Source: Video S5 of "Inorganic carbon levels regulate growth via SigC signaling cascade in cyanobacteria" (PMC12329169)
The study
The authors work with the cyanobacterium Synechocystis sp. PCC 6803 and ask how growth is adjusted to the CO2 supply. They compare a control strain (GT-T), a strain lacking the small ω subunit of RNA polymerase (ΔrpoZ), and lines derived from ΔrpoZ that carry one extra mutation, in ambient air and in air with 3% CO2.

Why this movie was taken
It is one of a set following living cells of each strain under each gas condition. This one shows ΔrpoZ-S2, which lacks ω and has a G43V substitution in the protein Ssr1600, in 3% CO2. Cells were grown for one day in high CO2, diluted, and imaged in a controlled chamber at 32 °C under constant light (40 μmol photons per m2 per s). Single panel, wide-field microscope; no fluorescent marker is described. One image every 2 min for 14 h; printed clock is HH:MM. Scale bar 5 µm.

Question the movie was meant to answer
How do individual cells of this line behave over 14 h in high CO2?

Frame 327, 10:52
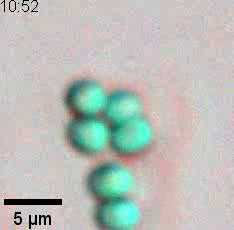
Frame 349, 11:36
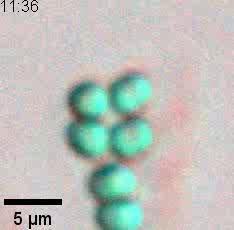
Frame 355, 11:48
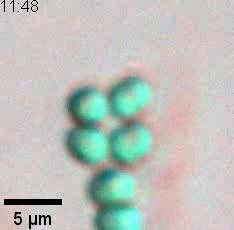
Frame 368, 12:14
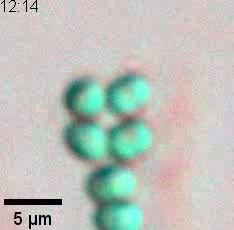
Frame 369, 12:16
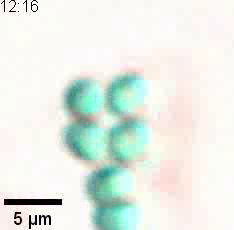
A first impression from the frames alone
Daughters separate in two abrupt steps, with a small recoil, hours after furrowing began. Seen: the daughters stay overlapped for hours. A gap opens at about 11:06-11:12, and then their spacing rises from about 2.9 to 3.7 µm between 11:28 and 11:32, with the lower cell moving slightly the other way. Known: growth at a doubling time near 8 h moves surfaces by only hundredths of a micrometre in minutes, and the background strain is nonmotile. Inference: an envelope, septal-wall or surface link stored growth strain and then broke. Stepwise mechanical release is described in some rod-shaped and coccoid bacteria with different envelopes, but the background does not mention it here. If it is typical of this line, the final wall cleavage would be delayed relative to septation.

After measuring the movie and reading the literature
Some cyanobacterial sister cells pop apart within minutes
After hours of lying partly over one another in the image, two newly divided Synechocystis cells moved apart in two jumps of a few minutes each; 6 of 19 sister pairs measured across five movies jumped, including pairs of the control strain, so this looks like an ordinary variant of late cell separation, and its cause was not tested.

Synechocystis divides by pinching a rounded cell in two, and sisters often stay in contact long afterwards. Here one sister pair in the ΔrpoZ-S2 line lies partly overlapped for hours, then parts in two jumps. What links the cells, and what pushes them, could not be tested: there is one focal plane, no envelope marker and one image every 2 min. A sharpness test for a tilted pair was neutral.

The jumps are real. Spacing is 2.38±0.05 µm before, 2.97±0.08 between and 3.98±0.06 after, against 0.05 µm of frame-to-frame noise. They fall at 11:06-11:10 and 11:28-11:32. Neighbours barely move in the second jump, so flow, drift and focus do not explain it, and the new positions persist.

The two jumps differ. In the first, the upper cell swings about 1 µm around a nearly still lower cell. In the second, they part vertically and both shift left, by 0.81 and 0.54 µm, so the lower cell's recoil is not slight. Background appears between them only after the second.

Abrupt parting is neither special to this line nor the rule. Six of 19 sister pairs measured in five movies jump at least 0.5 µm within four frames: 2 of 9 in the control strain, 2 of 5 in ΔrpoZ-S1 and 2 of 5 in ΔrpoZ-S2. Thirteen do not, one of them, in this same group, borderline at 0.39 µm. The sample is small and biased, since jumpers were found first by a detector and not every window reaches separation. The two-step form was seen once. In ΔrpoZ in high CO2 the sudden events are lysis.

The best reading is an ordinary variant of late separation: a residual contact lets go and the pair, free in liquid in a 96-well plate, swings and parts. A broken mechanical link is plausible, most of all for the second jump, but is inferred. Delayed wall cleavage in this line is not supported.

The paper says only that S2 cells divide like the control; the stills in Fig. 5b and Fig. S10 are too sparse to show jumps. The nearest paper opened, PMC5310064, reports some Synechocystis daughters moving apart over 10-20 min. Faster single jumps are what is left as new, and may be hidden in that movie. Millisecond parting is known in some Gram-positive groups, not in the Gram-negative cocci tested (PMC4999543). No report of jumps in Synechocystis turned up in the searches.

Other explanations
1) Fracture of a septal-wall or envelope link storing growth strain (first reader): about 20%. For: speed, long prior contact, opposed motion and gap in step 2. Against: step 1 is mainly rotation; 2-min sampling cannot show millisecond release; the Gram-negative cocci surveyed separate gradually. Cause untested.
2) Pure projection, a pair tipping flat with nothing breaking: about 10% for both steps, possibly much of step 1. Against: gap after step 2; flat sharpness test.
3) Neighbours: UR sliding on UL, or adhesion to the left column (UL-UR 2.32, 3.20, 3.01 µm; LL-LR 3.47, 3.67, 3.23 µm): about 8% as sole cause; may contribute to step 2, since both cells move left.
4) Flow, drift, focus or codec: about 2%. Other cells do not share the motion; positions persist.
5) Delayed wall cleavage as a trait of ΔrpoZ-S2: not supported. Control pairs jump too (2 of 9), S2 in 2 of 5; the time from septation to separation was not measured.

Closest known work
Nearest: PMC5310064 (opened by passages), long-term tracking of Synechocystis: after cytokinesis some daughters moved apart over 10-20 min, ending with a gap of a few microns. Same: organism, only some pairs. What is left: single jumps of 2-4 min (10 min in one S1 pair), and in one pair two jumps within about 26 min. Its movie was not viewed, so its separations could contain such jumps.
PMC4999543 (opened by passages): millisecond mechanical separation in Staphylococcus/Macrococcus and Actinobacteria; gradual in the two Gram-negative cocci tested; three phyla surveyed, cyanobacteria not among them. Same: abrupt parting. Differs: hinge and millisecond speed not shown here.
PMC12462475 (opened by keyword): CurT in cyanobacterial division; no separation kinetics in the passages returned.
PMC4557339 (abstract opening only): staphylococcal shape changes; different envelope.

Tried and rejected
Codec or drift as cause: rejected. Line specificity: not supported, since control pairs jump. Universality: rejected, 13 of 19 pairs do not jump in the window tracked. Tilt test by edge sharpness: neutral, no positive control run. UL-LL rise of 0.39 µm: borderline, counted as no jump. An S1 pair's 0.31 µm rise falls at the edge of its window (frame 201) and was not counted. Large peaks in ΔrpoZ high CO2 were lysis. The 12:16 brightness change is 21-22 frames after step 2. Centroids are biased when cells overlap, so projected distances below about 1.5 µm are approximate.

